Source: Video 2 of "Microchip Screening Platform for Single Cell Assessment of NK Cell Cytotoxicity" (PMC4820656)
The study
The authors load human natural killer (NK) cells and target cells into a silicon-glass chip with thousands of microwells, and use fluorescence imaging to score how individual NK cells act on their targets.

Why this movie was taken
It is one of three example time-lapses of resting (not IL-2-activated) human peripheral blood NK cells with K562 leukemia cells, seeded at about 1 NK cell to 3 targets. One microwell, about 50 µm wide, is shown as a colour overlay on transmitted light. Colours, as in the paper's figures: blue, NK cell (calcein red-orange); green, target-cell calcein, kept while the membrane is intact; red, target-cell DDAO, which binds covalently, remains after death, and is weak in live and stronger in dead targets. The paper does not explain the red haze outside the well. Imaged at 10x every 3 min for 12 h; this excerpt's printed clock runs from about 05:14 to 06:33 (h:min). No scale bar.

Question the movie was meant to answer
Does the NK cell kill any targets in its well, and if so how many and when?

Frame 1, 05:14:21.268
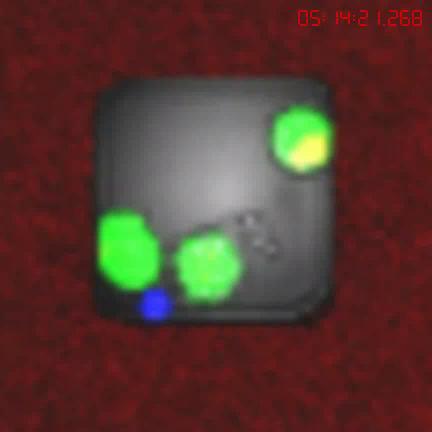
A resting human NK cell shares a microwell with three K562 leukemia cells, and all three targets are still alive by the calcein test: each holds its dye, so each plasma membrane is intact. K562 cells carry almost no MHC class I, so they barely engage the NK cell's inhibitory receptors and are, from other work, readily killed even without IL-2 priming. Killing normally requires contact. The NK cell forms a synapse, polarizes its lytic granules and releases perforin and granzymes; perforin damage can spill calcein within minutes, whereas granzyme or death-receptor apoptosis may leave the membrane intact for longer. Covalently bound DDAO should persist and strengthen in a dead target, so the well can show whether, when and how many times this cell kills.

At just over five hours, the NK cell, about half a target's diameter, lies rounded between two targets, touching or nearly touching the one at the side wall and close to the other. That proximity permits a synapse but does not prove one. The third target sits apart, with a concentrated DDAO patch on one side; because it retains calcein, I read this as uneven labelling or possibly early stress, not death.

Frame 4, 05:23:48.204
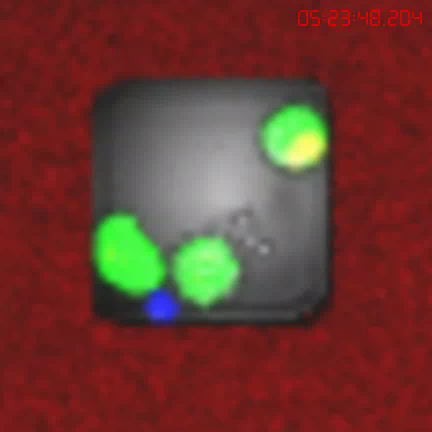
The NK cell stays beside the side-wall target for these nine minutes without killing it: all three targets keep their calcein, so no membrane has been breached. As that target lengthens and leans toward the middle of the well, the NK cell shifts about 1.5 µm the same way and remains at its lower end. Moving together suggests adhesion, which in NK cells generally depends on LFA-1 binding ICAM-1, though crowding in the corner could also keep them together. If this is a synapse, the NK cell may still be integrating activating signals or polarizing granules, or it may have engaged without delivering a lethal hit; the movie cannot show which.

The middle target reshapes its edge but stays bright, probably through ordinary cortical activity, and the NK cell now lies closer to it. The distant target's DDAO patch persists without spreading, favouring uneven labelling over progressing death; the brightening haze outside the well makes small DDAO changes unreliable.

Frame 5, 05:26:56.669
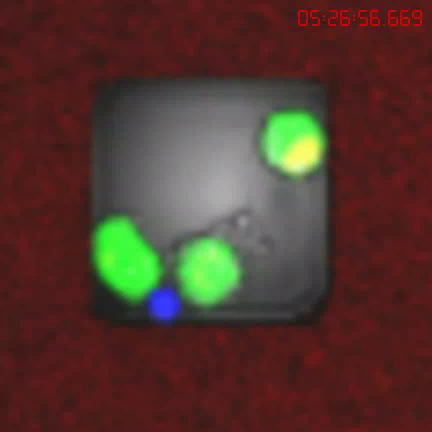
The NK cell still has not delivered a visible lethal hit: all three targets keep their calcein, so their membranes remain intact three minutes on. It stays wedged between the two nearer targets, shifting about 1 µm toward the middle one while the side-wall target draws back slightly toward its wall and extends downward beside it. These opposing movements weaken my suggestion that shared motion meant adhesion. The NK cell could be touching both targets, or simply be confined in the corner.

The middle target loses its pointed edge and becomes rounder. With calcein retained, this is probably reversible remodelling of its actin-myosin cortex rather than apoptotic rounding. An unlabelled, thin border along its upper side, present since the first view, stands out again and reaches toward nearby granular material; it could be a membrane extension or cell remnants. The distant target's DDAO patch stays confined to the same side although the surrounding haze has dimmed, so the patch belongs to the cell, but intact calcein still argues against death.

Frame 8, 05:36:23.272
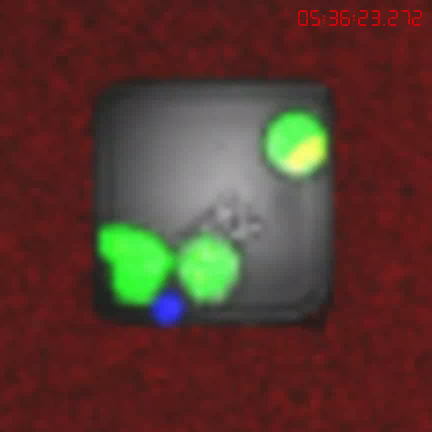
The NK cell has still not breached any target: all three K562 cells retain calcein more than 20 minutes after the first view. It stays in the notch between the two nearer targets, making hops of 1 to 2 µm that end within about 1 µm of where it began, so it is lingering rather than searching the well. Persistent contact with the side-wall target is plausible, but contact this long without membrane damage could mean weak activation, a non-lethal synapse, slow apoptosis or simple trapping.

The side-wall target changes most. It pushes a point up to the middle target by 05:30, pulls it back by 05:33, and reaches across again by 05:36, when its smooth, elongated body turns angular and its lower flank pulls off the wall, leaving a concave edge. Such fast, repeated reshaping with calcein held probably reflects actin-myosin contraction and protrusion in a living cell. An early response to NK attack remains possible, but sustained rounding, blebbing or dye loss would be needed to support it.

The distant target's DDAO patch stays confined to one side, again favouring uneven labelling.

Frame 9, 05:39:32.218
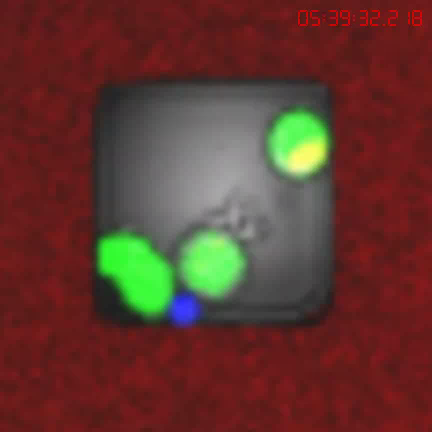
The NK cell makes its largest step so far, about 3.5 µm along the well's edge in three minutes, settling under the middle target while still bordering the side-wall target. The side-wall target swings its lower end about the same distance in the same direction, so it may have pushed the NK cell or carried it along by adhesion; active NK crawling is also possible. The middle target shifts about 1 µm away and rounds up, which would fit gentle crowding as its neighbours press in.

The side-wall target has withdrawn the tip that reached the middle target and is now a curved, elongated body, its lower flank still off the wall. Losing that protrusion so quickly while keeping calcein supports reversible actin-myosin remodelling over progressive NK-induced damage. All three targets still hold calcein, so there is no visible lytic kill. If the NK cell is changing partners, it has left no detectable membrane breach in the first.

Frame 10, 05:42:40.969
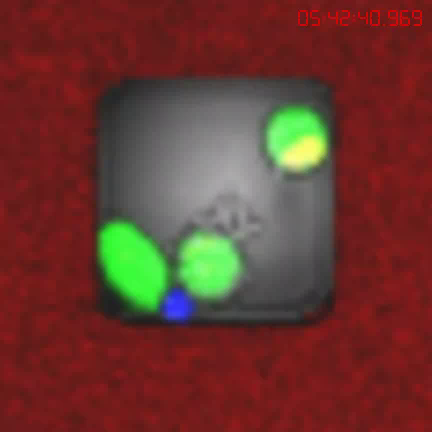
The NK cell moves back just under 2 µm along the well's edge toward the side-wall target, undoing about half of its last step, so it has probably not changed partners. That target's lower end draws back only about 1 µm, so dragging alone does not explain the return; active crawling or adhesion could, as could a nudge from the middle target, which drifts about 1 µm the same way. The NK cell now tapers into the gap between the two, and the side-wall target's end looks blunter beside it. Close apposition to both is likely, but a working synapse is not shown.

The side-wall target fills in its concave flank and becomes a smooth ellipse, its upper end advancing about 2 µm along the wall. Recovering its contour with calcein retained again favours living cortical remodelling over blebbing or lysis. All three targets still hold calcein. The distant target's DDAO patch looks slightly broader, which rotation or labelling noise could explain.

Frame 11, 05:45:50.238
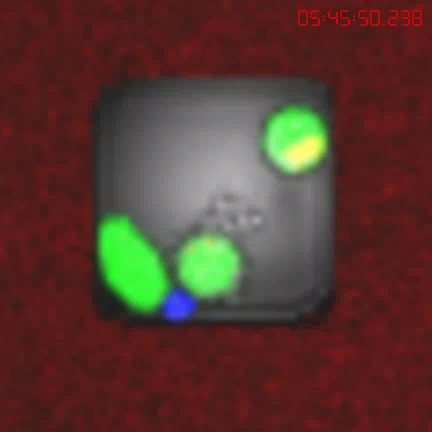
The NK cell settles after its back-and-forth step, moving less than 0.5 µm in these three minutes and still nestled against both nearer targets. All three K562 cells retain calcein, so there is still no membrane breach. Stopping fits stable adhesion or a synapse, but also a cell wedged in a niche.

The side-wall target rounds off its end beside the NK cell while its upper end extends about 1 µm along the wall and becomes more angular, probably continued cortical remodelling in a live cell.

The middle target keeps its round outline and shows two faint DDAO specks on its upper margin, on the side facing the granular material and away from the NK cell. They stand out although the outside haze has dimmed, yet they are small, and a speck just as strong showed there at 05:30 and faded again. Uneven labelling or adhering labelled remnants is likelier than early death.

The distant target's DDAO patch narrows again, so its slight broadening last time was not progression.

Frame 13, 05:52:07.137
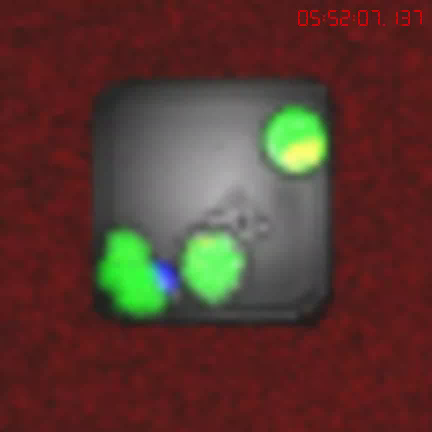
The NK cell leaves its corner niche and climbs the side-wall target's flank, pressing closely against it. After a small outward shift, during which its edge already overlaps this target's lower end, it travels about 7.5 µm in the last three minutes, its largest step so far. This argues against my earlier idea that it was simply trapped, and probably reflects active crawling, though the target's movement could have helped. Its flattened profile now overlaps the target's calcein signal, which fits tight adhesion or an early synapse; at 10x, one cell partly over the other would look similar. A narrow gap now separates it from the middle target.

In the same three minutes the side-wall target draws in its upper end about 3 µm and becomes lobed, its outline shrinking by nearly a fifth. Its calcein also dips for the first time, slightly, where a contracting cell should look brighter, while the other two targets hold theirs unchanged. Contact, deformation and dimming coincide, so its membrane may just be starting to leak; the lobes could still be actin-myosin contraction or early blebbing. Since calcein is shown near the display's maximum, the true loss may be larger, but most of the signal remains and no target has lysed yet. The middle target, now tapered below, shows no spread of its DDAO specks.

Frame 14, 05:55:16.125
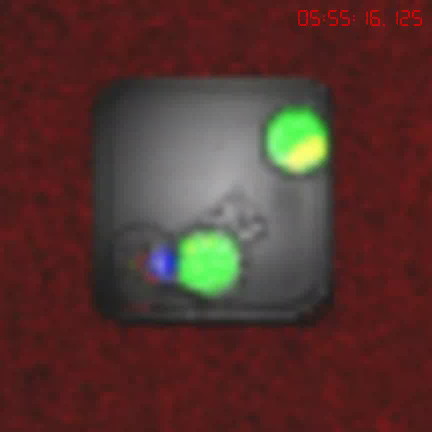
The NK cell makes its first visible kill: between 05:52 and 05:55 the side-wall target loses essentially all its calcein, leaving a faint, rounded ghost. Complete loss within three minutes, beside the closely pressed NK cell, points to membrane rupture, most likely perforin-mediated lysis with osmotic swelling, as the round outline suggests. Granzyme or death-receptor apoptosis could have started earlier and ended in secondary rupture, and spontaneous death is possible but less likely given the contact. The lobes I hesitated over last time now look more like an early response to attack than ordinary remodelling.

The ghost shows only faint DDAO specks, mainly beside the NK cell, not yet the stronger signal expected of a dead target. The NK cell keeps its own dye, so it survives the attack. It shifts about 3 µm, remaining at the ghost's edge while now touching the middle target, which has rounded up and moved about 1 µm closer. The middle and distant targets both retain calcein.

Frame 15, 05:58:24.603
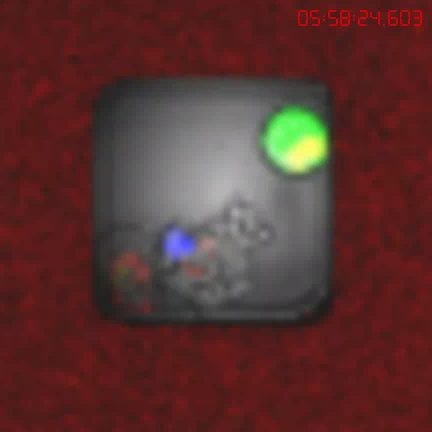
The NK cell now has a probable second kill: the middle target, bright and smoothly rounded three minutes ago, has lost its calcein and become an irregular, granular remnant about as wide as the living cell was. The NK cell has moved about 5 µm to its upper margin and still holds its own dye. Membrane rupture this soon after the first, with the NK cell alongside, fits serial perforin-mediated killing; in other microwell work, such abrupt calcein loss goes with swelling and bursting (PMC2980494). The two losses fall in consecutive imaging intervals, so they are less than about six minutes apart. That may mean a rapid second granule release, or overlapping attacks begun while the NK cell lay between both targets; a slower granzyme or death-receptor route is also possible.

DDAO appears in two patches in the new remnant, near the NK cell, and has strengthened in the first victim, the delayed confirmation of death I was awaiting. Its labelled material now lies toward the side wall, separated from the NK cell. The distant target keeps its calcein and unchanged DDAO patch, so death is confined to the cells the NK cell could reach.

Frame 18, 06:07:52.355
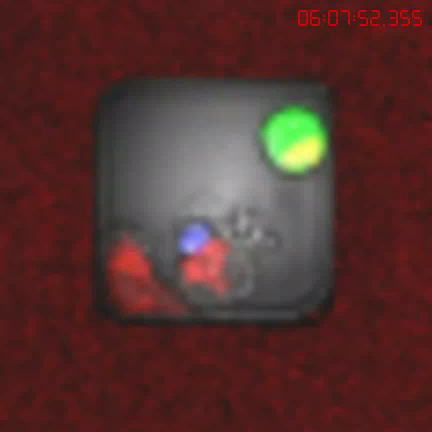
Both dead targets now confirm their deaths with DDAO, so the NK cell's count rises from one kill plus a probable second to two, the contact history making it the likely killer of both. The covalent dye strengthens step by step over nine minutes while the outside haze does not. Why it brightens is uncertain; relief of quenching as contents disperse or condense is one guess.

In the middle target, the two patches grow and merge into a lobed mass on the NK cell's side, within a pale rounded border. This fits a swollen membrane ghost with condensed contents. By the last view a faint, unlabelled dome has appeared above it, just beyond the NK cell, possibly a membrane bleb. The first victim's labelled material spreads along the well's lower edge as a weaker tail, probably a slumping or leaking corpse.

The NK cell moves about 5 µm, pauses, then returns about 2 µm to press against the middle corpse, keeping its dye. It has not detached to seek the distant target, whose calcein and DDAO patch are unchanged.

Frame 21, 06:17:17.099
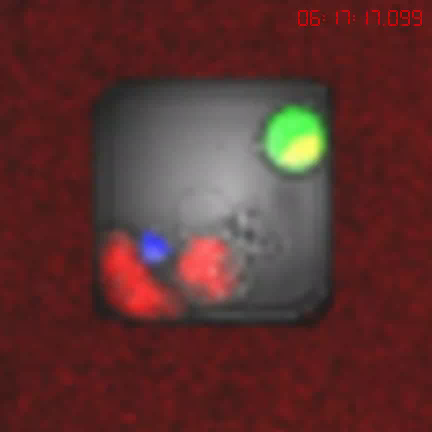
The NK cell lets go of its second victim and moves back to the first. It travels nearly 4 µm and then about 3.5 µm in successive three-minute steps, then slows to about 1 µm against the first corpse's flank, angular and still holding its own dye. Detaching fits a cell that has finished with a dead partner; in other work, target death helps release cytotoxic lymphocytes. But its new contact is also a corpse, so this looks like local crawling with residual adhesion rather than directed search. The distant target keeps its calcein and DDAO patch, and the count stays at two.

Both corpses keep brightening in DDAO. The first victim's weak lower region fills in rather than fading, so my "leaking" suggestion is less likely than retained, slumped protein. In the middle corpse, the lobed mass spreads and rounds within its pale border, probably as the contents loosen and disperse. The faint unlabelled dome above it is clearer now, possibly a membrane bleb that excludes labelled protein.

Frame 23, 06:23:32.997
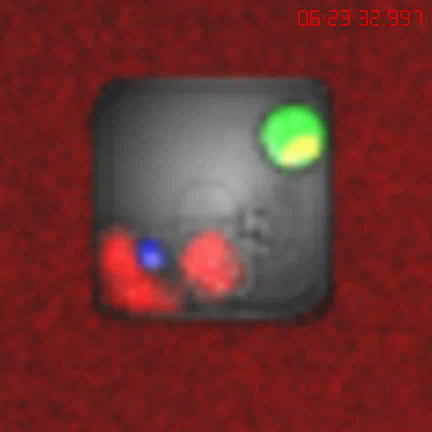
The NK cell stays with its first victim instead of seeking the live target, so the count remains two. It slides about 2 µm down the corpse's flank in the first three minutes, rounding up, then barely moves, with its own dye retained. The corpse was already bent along this side, but its flank is now dented about 1.5 µm deeper where the NK cell sits. A soft dead cell could yield to pressure, or the NK cell could partly cover it, so this looks like residual adhesion or resting rather than a new attack; there is no intact membrane left to breach.

The middle corpse's DDAO-labelled contents fill in from a lobed mass to a smoother oval occupying most of the pale border, supporting gradual spreading of retained protein within the ghost. The brighter haze makes intensity unreliable, but the shape change stands. The unlabelled dome above, about 10 µm wide, is more sharply outlined, which favours a swollen membrane bleb over scattered remnants.

The distant target keeps its calcein and confined DDAO patch, still out of the NK cell's reach.

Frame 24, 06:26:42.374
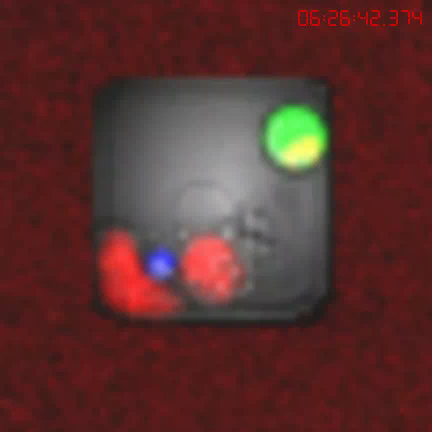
The NK cell peels partly off its first victim and rounds up in the gap between the two corpses, about 2.5 µm from its last position and nearly touching the middle one. This short step is probably local crawling with weak adhesion, though a nudge from a settling corpse could contribute. It keeps its own dye, and with no live target within reach the count stays at two.

The dent in the first corpse follows the NK cell: the upper flank fills out by nearly 1 µm where the cell has backed away, and the flank further down is now set back beside its new position. This fits a soft corpse yielding to the NK cell, or the NK cell overlying its edge. The corpse's broader bend remains, so that part is more likely slumping into the corner.

Both corpses keep strong DDAO while the outside haze dims, so the signal is retained in the dead cells. The middle corpse's contents look slightly rounder, with pale beads near the dome's base, perhaps small membrane vesicles or a focus effect. The distant target shifts less than 1 µm, retaining calcein and its confined DDAO patch.

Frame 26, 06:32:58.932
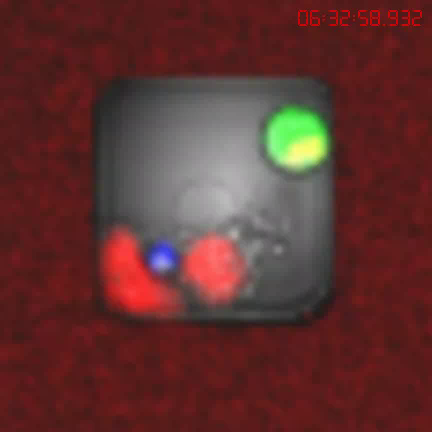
The NK cell stays alive and motile but gains little ground toward the live target, so the excerpt ends with two kills. Over the first three minutes it stretches upward between the corpses, its labelled body shifting nearly 3 µm and leaving a pale end behind; by the next view it has rounded up and slipped back, for a net gain of about 1.5 µm. This fits a brief polarization for crawling, with the pale end perhaps a uropod, the trailing tail of a migrating lymphocyte. Movement between successive channel exposures could also produce that offset.

Both corpses retain strong DDAO and their overall shapes, so death looks complete. The granular material beside the middle corpse loosens and rearranges, probably as drifting fragments or vesicles.

The distant target still holds calcein about 35 minutes after the second kill. Its survival could reflect lack of contact alone; without a new encounter, the movie cannot tell whether this NK cell is exhausted or still able to kill.

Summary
A resting human NK cell shares a microwell with three K562 leukemia cells. From other work, K562 cells lack MHC class Ia (PMC6352444), so they barely inhibit NK cells, and contact can trigger release of perforin and granzymes. From 05:14 to about 05:49 the NK cell lingers beside two targets while all three keep calcein, so their membranes are intact. By 05:52 it has crawled onto the side-wall target's flank as that target shrinks, becomes lobed and dims slightly, perhaps the first leak. This target loses its remaining calcein by 05:55, and the middle target loses its own by 05:58, with the NK cell alongside each. Such abrupt losses fit perforin-mediated lysis, though apoptosis ending in membrane rupture remains possible. DDAO then strengthens in both corpses, confirming death. The NK cell keeps its dye and moves between the corpses until 06:33 without reaching the distant target. That target keeps its calcein throughout, showing that death stayed confined to the NK cell's neighbours.

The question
Yes: two of the three targets die, and the NK cell very probably kills both. The side-wall target loses its calcein between 05:52:07 and 05:55:16, after a slight dip already visible at 05:52:07, and the middle target between 05:55:16 and 05:58:24; the lethal hits may have come earlier. DDAO strengthening, clear in both by 06:07 and still strong at 06:32, confirms the deaths. The movie answers whether, how many and when within this excerpt, to about three minutes. Attribution is strong but indirect: no lytic granule or synapse marker is imaged, yet in the companion well without kills three targets kept calcein for over ten hours, so spontaneous death of two neighbours within minutes is unlikely. The excerpt alone cannot speak for the rest of the 12 hours, but the authors' movie descriptions list examples with 0, 2 or 8 kills and report no killing outside the sequences shown, which matches two here.

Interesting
First, the NK cell spends over half an hour near both victims, then they rupture less than about six minutes apart. It may have delivered overlapping hits, or one success may have primed the next. Contact alone is not enough: in the companion well without kills an NK cell stayed beside targets for hours. The timing is firm; the mechanism is a guess. Faster imaging with a degranulation reporter and granzyme and caspase-8 sensors in targets, with and without perforin inhibition, could separate these.

Second, the middle corpse's DDAO mass fills in gradually, as it also does in corpses of the companion well with eight kills, beneath an unlabelled dome about 10 µm wide that first shows about ten minutes after calcein loss. The dome could be a swollen membrane bleb that excludes labelled protein. I am moderately sure of the structure, less of its origin, since granular material and a thin border lay there before death. Membrane dye, propidium iodide and higher-resolution imaging would test this.

Third, the NK cell stays among corpses for 35 minutes, although a live target lies within 40 µm. This could mean residual adhesion, granule depletion or chance, and I am unsure which. Blocking LFA-1 or presenting fresh targets would help.

